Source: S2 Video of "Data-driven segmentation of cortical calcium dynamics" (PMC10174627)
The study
The authors image calcium through the intact skull of awake, head-fixed young mice (P21-22) on a rotating disk, without direct stimulation. They split each recording by independent component analysis (ICA) into components, classed as neural or artifact (blood vessels, movement, optical effects), and rebuild movies from chosen components.

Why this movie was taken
The whole-field average (global mean) is subtracted before ICA and must be added back afterwards. The same recording is rebuilt in three ways. Left: all components plus the original mean. Centre: neural components only plus the original mean. Right: neural components only plus the mean after a 0.5 Hz high-pass filter. The mouse is presumably Snap25-GCaMP6s (calcium sensor in all neurons); the caption does not state it. The masked field covers both cortical hemispheres and the olfactory bulbs. Colour is ΔF/F on one shared scale, purple (-0.17) to red (0.38). Recordings were generally analysed at 10 frames per second, about 6.9 µm per pixel; no clock or scale bar is visible in the frames supplied, and playback speed is not stated.

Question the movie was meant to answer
How does the rebuilt cortical signal compare when artifact components are kept or left out, and when the mean is added back unfiltered or filtered?

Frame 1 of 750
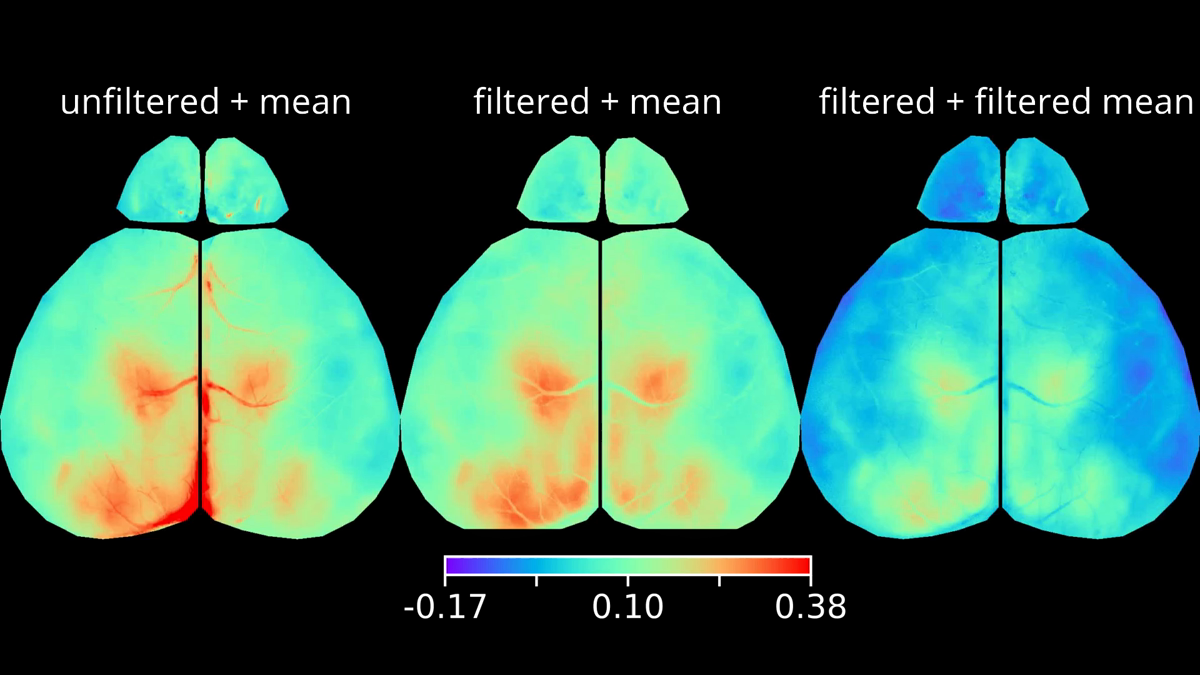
Neurons across both hemispheres and the olfactory bulbs of an awake young mouse are reporting their activity through a calcium sensor, presumably GCaMP6s. Spiking and synaptic input raise calcium, and the sensor brightens and fades slowly, so each patch pools the cell bodies and neuropil of many neurons. Callosal and thalamic connections commonly make matching areas of the two hemispheres active together. Blood lies in the same light path: haemoglobin absorbs light, so changes in vessel calibre or oxygenation can mimic neural signals. The three rebuilds test how far vascular components and the slow shared mean shape what looks like cortical activity.

The cortex is already regionally active. Paired medial patches, probably limb or trunk sensorimotor cortex, are elevated, as are posterior areas, probably visual and retrosplenial, more strongly in one hemisphere. These patches persist without artifact components, supporting a neural origin. The midline and posterior venous sinuses and their tributaries, strongest in the full rebuild, largely lose their high signal in the neural-only one, though pale vessel traces remain. With the high-passed mean, the same patches sit on a much lower baseline, so the slow global signal is positive now; whether it reflects arousal, movement or blood cannot be told from one frame.

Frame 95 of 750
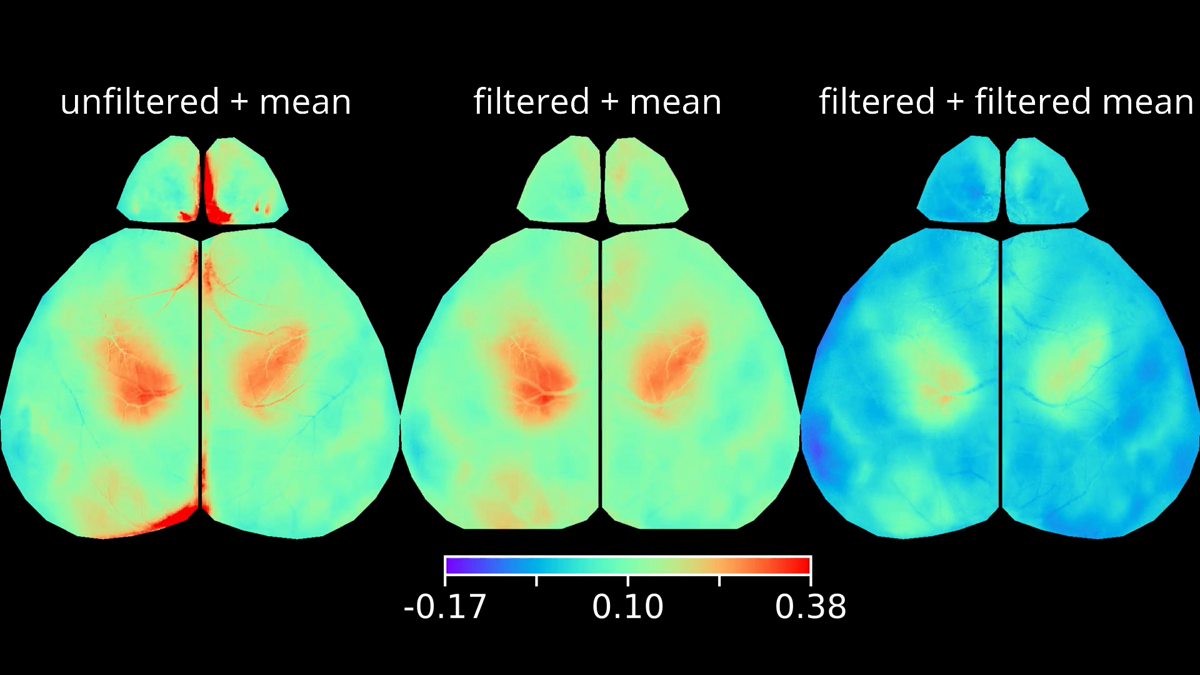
Two cortical systems part ways here: posterior areas, probably visual, surge in both hemispheres and then quieten, while the paired medial sensorimotor patches stay active. The posterior surge peaks about 1.2 seconds in, with the initially weaker hemisphere catching up, and is mostly gone now. The medial patches extend forward and laterally, perhaps recruiting neighbouring limb territory; one of them peaks two seconds after the visual surge, and both now begin to weaken. Each frame lasts 0.04 seconds, so they stay elevated for nearly four seconds, several times the GCaMP6s half-decay of about 0.4-0.65 seconds in other transgenic mice (PMC4177405), and their neurons probably kept firing. Movement or arousal could drive this, but behaviour is not shown.

All three rebuilds keep these changes, supporting a neural origin. The vessel between the olfactory bulbs behaves differently: it becomes intense only with artifact components kept, while the midline sinus beside the posterior cortex fades, probably reflecting blood or movement. The slow mean climbs from about 0.11 to 0.17 ΔF/F within 1.2 seconds, holds there, and has just dropped back to about 0.12, so the high-passed version first sinks further below the unfiltered one and then returns to about its starting distance.

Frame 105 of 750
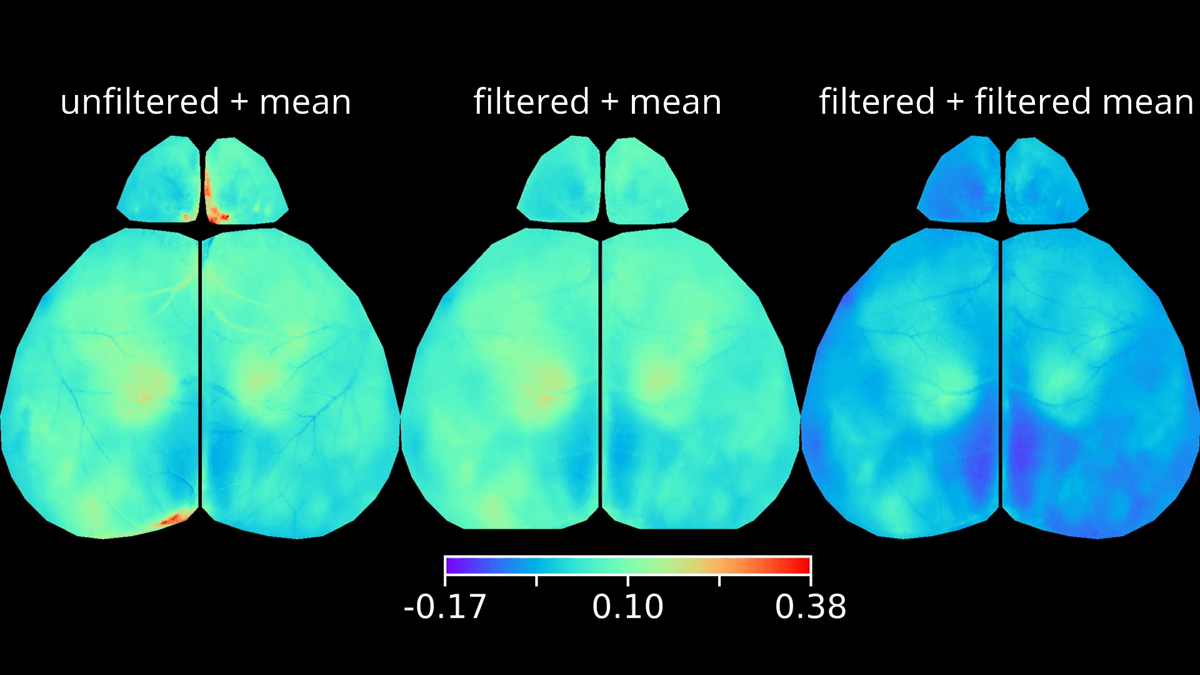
The sensorimotor neurons dim sharply, and retrosplenial cortex drops below the tissue around it. The paired medial patches lose little in the first 0.15 seconds, then roughly halve in both hemispheres by 0.4 seconds, losing most of their forward-lateral extensions and leaving weak posterior cores. That is as fast as GCaMP6s half-decay in other transgenic mice (about 0.4-0.65 seconds, PMC4177405), so firing has probably fallen abruptly, with the sinking global signal adding to the loss. While the patches dim, a matching strip on each side of the posterior midline falls by nearly 0.09 ΔF/F in the high-passed rebuild, probably as retrosplenial neurons lose excitatory input or are inhibited.

The dip survives artifact removal, favouring a neural origin, though haemoglobin absorption beside the sinus could contribute. With artifact components kept, the olfactory vessel, anterior veins and posterior sinus also lose their high signal, so blood or movement signals subside alongside the neural ones. The unfiltered rebuilds fall about 0.08 across the cortex and the high-passed one about 0.04, so roughly half the loss is a fast global drop and half a declining slow mean; high-passing leaves the regional pattern intact.

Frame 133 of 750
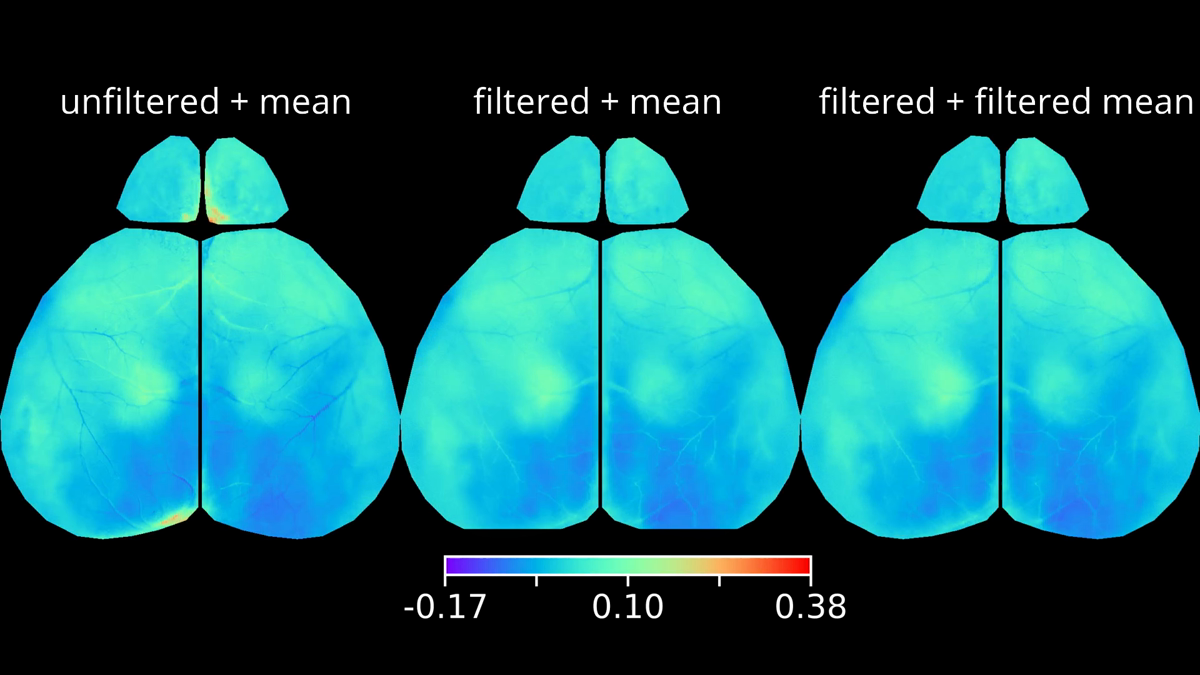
Retrosplenial cortex recovers first and the olfactory bulbs flare, while posterior-lateral cortex, probably visual, quietens. The paired midline dips fill in over about 0.4 seconds. Meanwhile a lateral dip develops in one hemisphere and then, more weakly, in the other, so retrosplenial and visual neurons briefly move in opposite directions. Both medial sensorimotor patches rebound at the same time, one more strongly, so their firing resumes unequally. Frontal-medial cortex, perhaps secondary motor, rises with them. Retrosplenial and visual areas then fall together in the last 0.2 seconds, probably through a shared loss of excitatory drive, although delayed haemoglobin absorption could add to the dip.

The bulbs rise by about 0.07 ΔF/F to a peak near mid-interval and fade within half a second. This survives artifact removal and high-passing, favouring a brief neural response, perhaps to sniffing, although breathing is not shown. The vessel between them and the sinus also flare, but strongly only with artifact components kept. The unfiltered and high-passed neural rebuilds now nearly match, so the slow mean has fallen close to zero. Vessels look pale over quiet cortex, probably because they mask the neuronal decrease beneath.

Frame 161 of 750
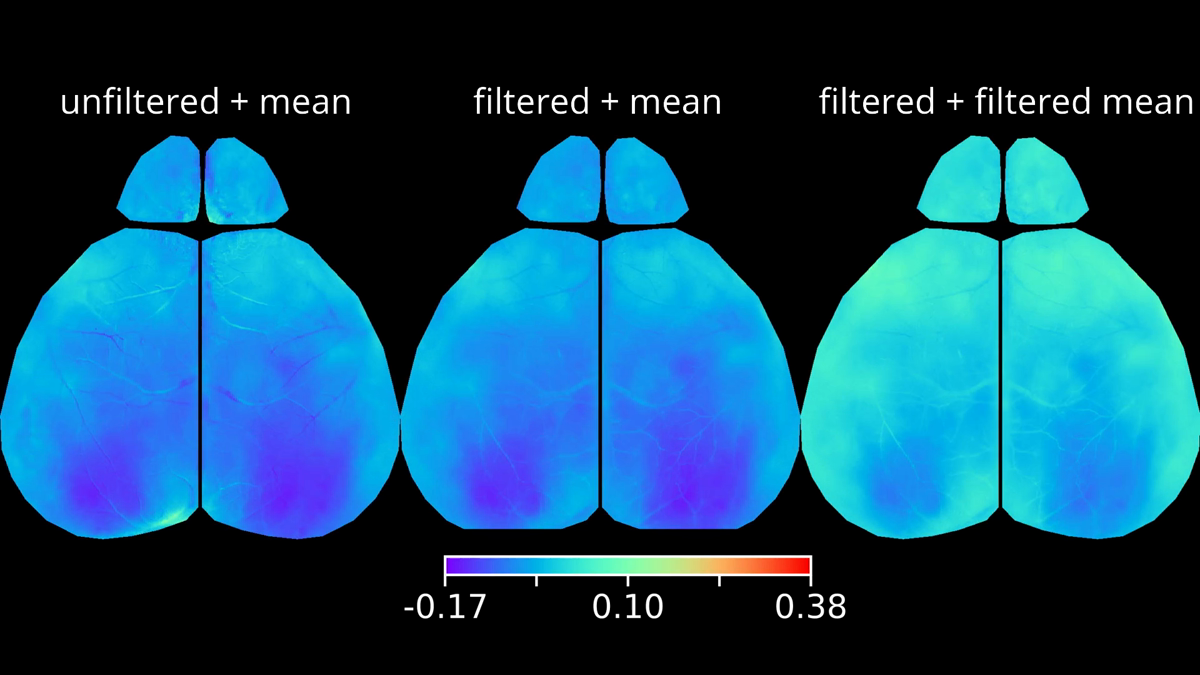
The medial sensorimotor neurons now fall quiet, and both visual areas settle into a deep low. The paired patches, still visible at the start, weaken and vanish within about 0.6 seconds, as GCaMP6s decay would allow if firing stopped. A small lateral patch, probably barrel or other somatosensory cortex, then stands out in one hemisphere and weakens, suggesting a local, one-sided input.

The posterior-lateral dips deepen almost symmetrically. Tissue beside the posterior midline first sinks with them and then recovers, so visual and retrosplenial neurons separate again. The dips survive artifact removal, favouring reduced neural activity, though haemoglobin absorption after the earlier surge could add to them.

Both rebuilds with the original mean sink across cortex and bulbs, but the high-passed one does not, so the slow mean has turned negative. Falling arousal or rising blood volume could explain this. High-passing keeps the regional pattern but makes frontal cortex look more active. The olfactory vessel signal fades too.

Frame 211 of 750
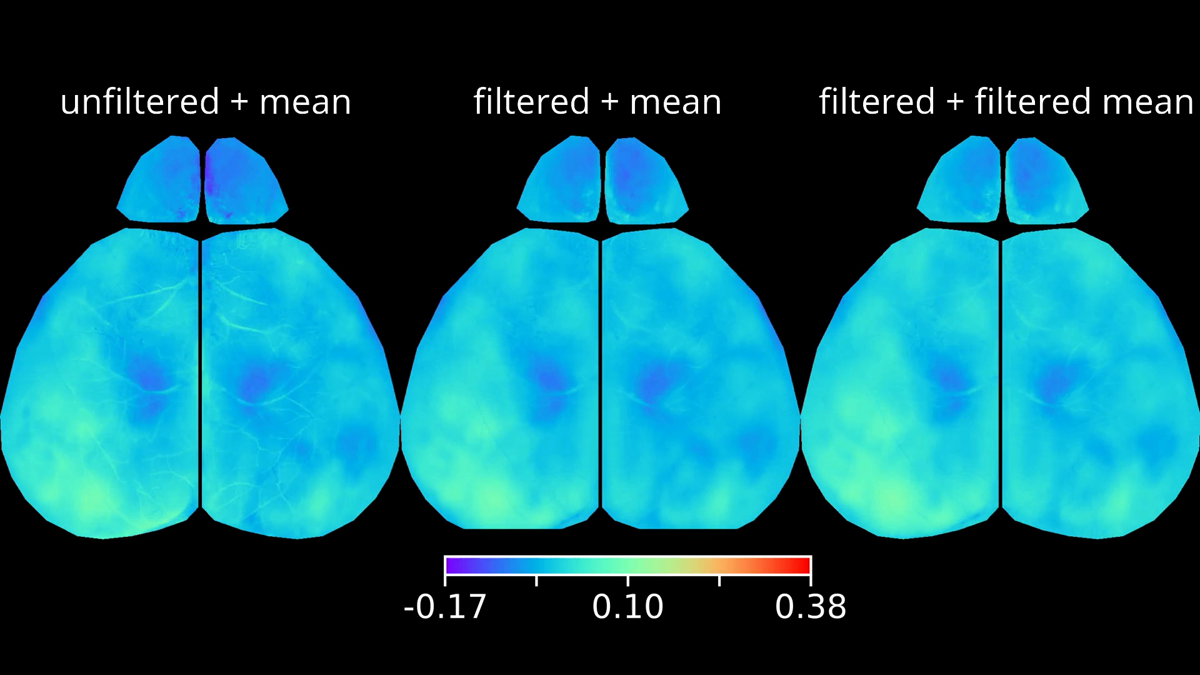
Visual cortex leaves its deep low, while the medial sensorimotor areas that were active earlier sink below their surroundings. The visual lows persist for about 1.4 seconds of this interval and then break up within about half a second. One hemisphere's posterior-lateral cortex ends elevated while its partner stays patchy, so renewed excitation probably reaches the two sides unequally. The paired sensorimotor dips develop gradually and remain deep relative to their neighbours; they look shallower in the original-mean rebuilds only because the global signal recovers beneath them. Reduced firing after prolonged activity could explain them, as could delayed blood-volume absorption; artifact removal does not exclude the latter.

Retrosplenial cortex rises, falls as frontal cortex briefly activates on both sides, then rises again, consistent with alternating networks. The one-sided somatosensory patch returns at least twice, suggesting repeated local drive.

The original-mean rebuilds sink to their lowest level early on, then recover across the cortex and now nearly match the high-passed one, so the slow mean has returned near zero. High-passing hides that global swing but keeps the regional sequence. The posterior sinus signal fades in the full rebuild.

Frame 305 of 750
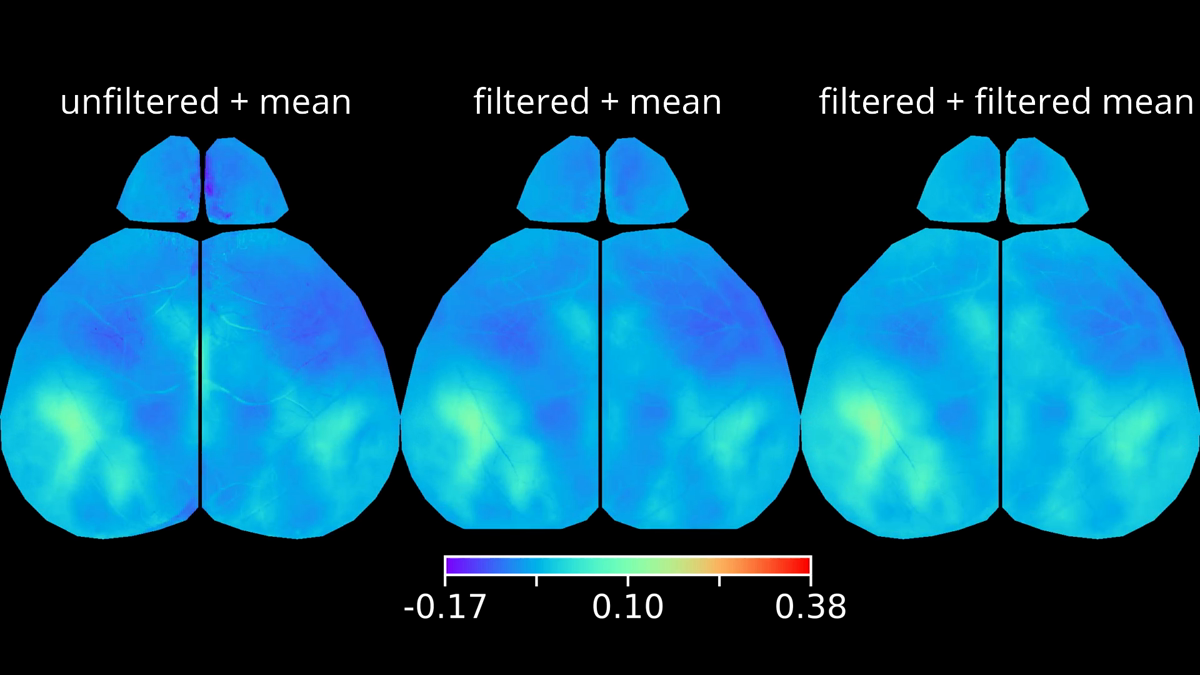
Cortical activity moves between territories over nearly four seconds. Visual cortex leads in one hemisphere as the sensorimotor dips fill. Frontal and lateral somatosensory areas then rise in one hemisphere, and their partners follow within about 0.8 seconds, perhaps through callosal or shared thalamic drive. Within the next 0.8 seconds the sensorimotor and neighbouring frontal cortex drop into a deep paired low while posterior cortex rekindles. The strongest response of the interval follows in the other hemisphere's visual cortex, rising about 0.1 ΔF/F and lasting roughly half a second. As it fades, lateral frontal cortex drops on both sides and activity passes back to the first hemisphere, reaching laterally, probably into barrel or higher visual areas.

The medial sensorimotor dips return without strong preceding activity there, so fatigue after prolonged firing explains them less well than alternating network drive. The frontal low follows activation closely, so haemoglobin absorption could deepen it. Thin dark vessels still cross active posterior cortex after artifact removal, showing incomplete separation.

The original-mean rebuilds brighten early, then sink below the high-passed one: the slow mean rises to about 0.02, then turns negative. The regional sequence survives in all three.

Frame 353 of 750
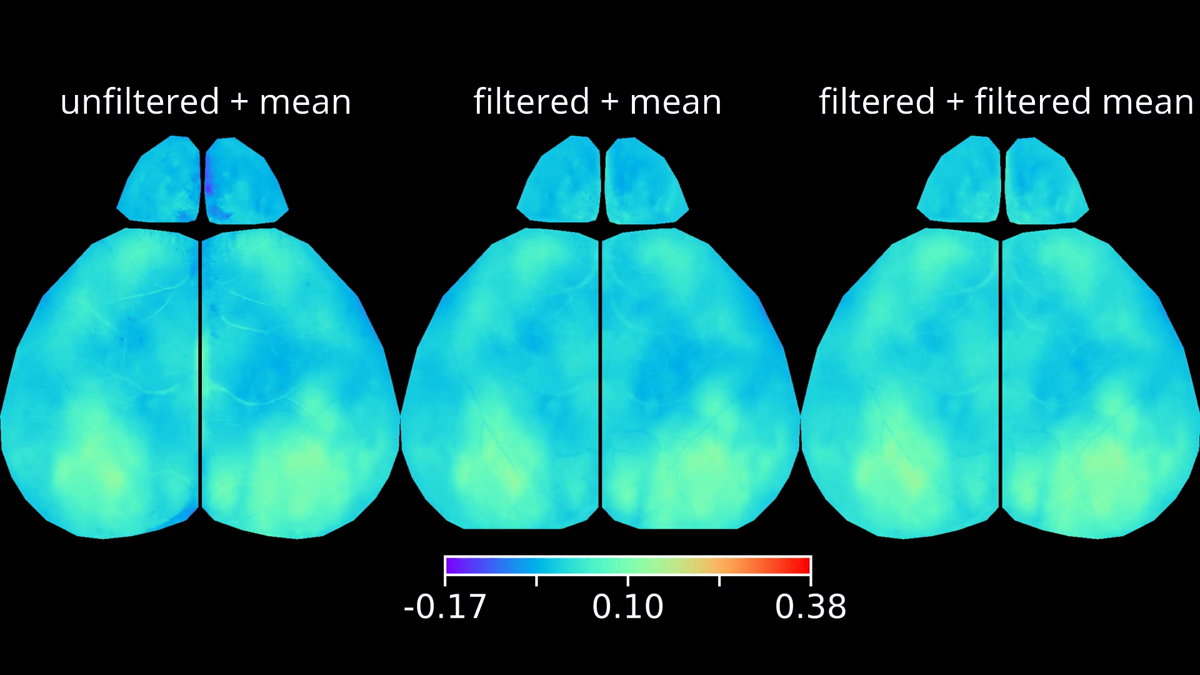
Visual cortex swings from a deep low to strong activity in both hemispheres within about 0.2 seconds, a rise of nearly 0.2 ΔF/F. Before this, the midline rises, probably cingulate and retrosplenial neurons, then frontal cortex recovers while paired medial sensorimotor areas dip. Posterior-lateral bands, probably higher visual or barrel cortex, stay active around a quieter core, probably primary visual cortex, so neighbouring areas separate. The bands then fade, and the core's low spreads toward the midline, deepest in one hemisphere, as frontal-lateral cortex rises. Lateral somatosensory cortex joins next, and the visual rebound follows, reaching the deeper hemisphere about 0.1 seconds later. This suggests shared thalamic or callosal excitation, perhaps with release from inhibition.

A swing this fast needs a strong synchronous burst to be seen through GCaMP6s, whereas blood volume usually changes more slowly. The swing survives artifact removal, so haemoglobin absorption explains this low poorly. The vessel between the olfactory bulbs stays low only with artifact components kept.

The original-mean rebuilds stay slightly below the high-passed one as the slow mean creeps toward zero; all three keep the fast regional sequence.

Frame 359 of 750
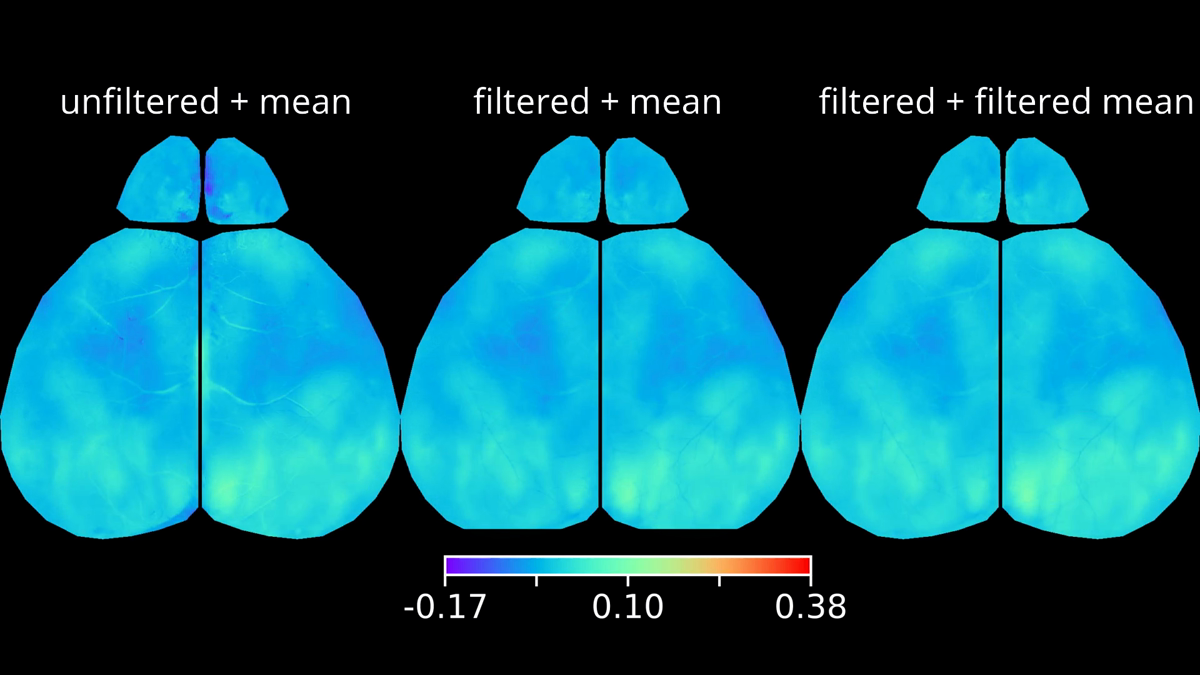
Both visual cortices lose the excitation of the rebound just described, and the medial sensorimotor areas dip deeper before one begins to fill. Visual signal falls by about 0.05 ΔF/F in a single 0.1-second sample, half of its excess, and then declines more gradually. GCaMP6s half-decay is slower in other transgenic mice (about 0.4-0.65 seconds, PMC4177405), so this cannot be one burst simply clearing: ongoing background calcium probably fell too, or a brief optical or movement change contributed. One hemisphere fades further; its partner keeps a posteromedial focus, probably medial visual or neighbouring retrosplenial cortex, so local drive probably persists there.

The sensorimotor dip is at first larger in this more active hemisphere, yet it becomes shallower by the next sample while its partner's stays. Bands beside the midline, perhaps cingulate and secondary motor cortex, stand slightly above their neighbours on both sides. Each hemisphere therefore appears to recover on its own schedule, despite the shared onset.

The rapid cortex-wide fall appears in all three rebuilds, so the 0.5 Hz high-pass keeps fast global changes. The original-mean versions remain slightly lower, placing the slow mean just below zero. The low olfactory vessel signal still appears only with artifacts kept.

